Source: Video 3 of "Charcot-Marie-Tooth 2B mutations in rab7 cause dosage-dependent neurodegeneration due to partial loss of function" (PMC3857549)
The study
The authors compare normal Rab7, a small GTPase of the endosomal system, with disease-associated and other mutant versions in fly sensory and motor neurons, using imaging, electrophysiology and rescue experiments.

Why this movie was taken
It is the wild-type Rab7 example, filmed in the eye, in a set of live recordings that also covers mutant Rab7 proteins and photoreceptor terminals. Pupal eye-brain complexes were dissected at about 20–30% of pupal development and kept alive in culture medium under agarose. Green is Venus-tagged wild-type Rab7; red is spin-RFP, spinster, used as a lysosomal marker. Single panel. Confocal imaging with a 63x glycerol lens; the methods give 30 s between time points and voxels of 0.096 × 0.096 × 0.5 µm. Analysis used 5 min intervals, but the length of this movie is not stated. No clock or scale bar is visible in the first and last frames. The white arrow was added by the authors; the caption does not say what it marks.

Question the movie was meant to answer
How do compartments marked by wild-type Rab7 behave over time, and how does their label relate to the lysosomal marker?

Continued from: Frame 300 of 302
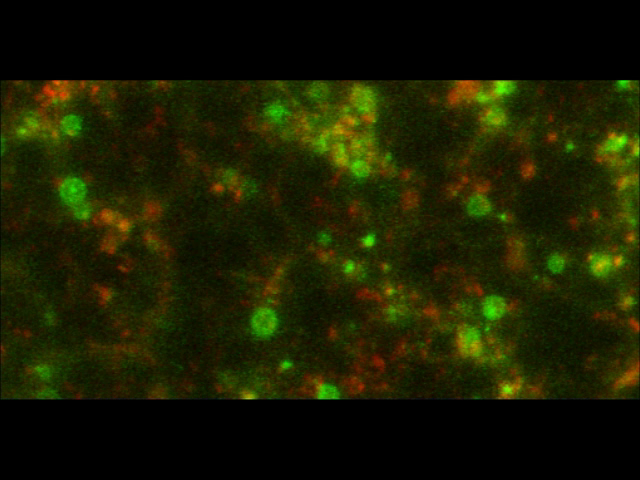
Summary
Rab7 cycles between cytosol and late endosomal membrane, where, from other work, it recruits transport and tethering effectors; Spinster marks degradative membrane. The 302 frames hold only 63 different images, so at the stated 30 s per time point they span about 31 min. Both labels bleach, Spinster's by about 40% overall and Rab7's by about a third.

From frame 1, large Rab7-coated endosomes lay among Spinster-marked bodies. Two on the left kept their coats to frame 300, with no loss beyond bleaching, and the one above the broad Spinster body dimmed but recovered (163–199). Others did not last: the large ring left of the lower-right cluster became diffuse (267–300), and the arrowed endosome dimmed, recovered with more Spinster (114–145), then gave way to a Spinster-rich body (231–258) that later broke up.

Endosomes formed contacts from frame 37. One docked on a lysosome at about 91 and parted by 132. Homotypic fusion candidates (114–163) were not confirmed. Spinster membrane tubulated and broke up, notably at 78–114, and tubulated again by 267. Many other appearances and disappearances fit movement in depth.

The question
The movie answers partly. Wild-type Rab7 stays on some large endosomes throughout, while others lose their outline and smaller compartments move, pair and part. This shows persistence of some coats, not the exchange rate of Rab7 molecules.

Rab7 and Spinster overlap only partly: some rings stay Spinster-poor, Spinster bodies often lie alongside with little Rab7, and clusters carry both. Mixed label sometimes separates again (114–132; 199–231), so some of it was proximity. Two cases suggest more: at far right, Spinster builds up inside a Rab7 outline that stays bright (249–300), and the arrowed endosome shifts from mainly Rab7 to mainly Spinster (231–258). Neither excludes depth. In the companion eye movie of Rab7-Q67L, an arrowed compartment makes the same shift more cleanly, from a Rab7 rim to a round Spinster-filled body, so this shift is not unique to wild type. In the V162M eye movie, Rab7 is more diffuse and large rings are scarce.

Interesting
1. Possible maturation of the arrowed endosome (231–258). Over about five time points, its Rab7 falls by over a third beyond bleaching while Spinster at the same place nearly doubles; the left endosomes keep their Rab7. This could be Rab7 release after lysosomal membrane is gained, or a lysosome replacing an endosome that sank. I am fairly sure of the label shift, unsure it is one compartment. Test: faster volume imaging with a loaded fluid-phase cargo to follow its identity, with and without HOPS knockdown.

2. Contact without lasting mixing (91–132). A Rab7 ring docks on a Spinster body, then leaves after a brief Spinster bridge. This could be reversible tethering or kiss-and-run. I am fairly sure they parted, unsure whether anything was exchanged. Test: photoconvert Spinster on the lysosome and look for it on the departing endosome.

3. Spinster tubules (78–114; 231–300). Lysosomal membrane extends and then breaks up or retracts, and one tubule points at a Rab7 endosome. Such tubules are known in fly muscle (PMC4574298). They could be lysosome reformation or membrane pulled through a contact. Shape change is likely, cause unknown. Test: depolymerise microtubules or inhibit kinesin, and resolve fission in volumes.

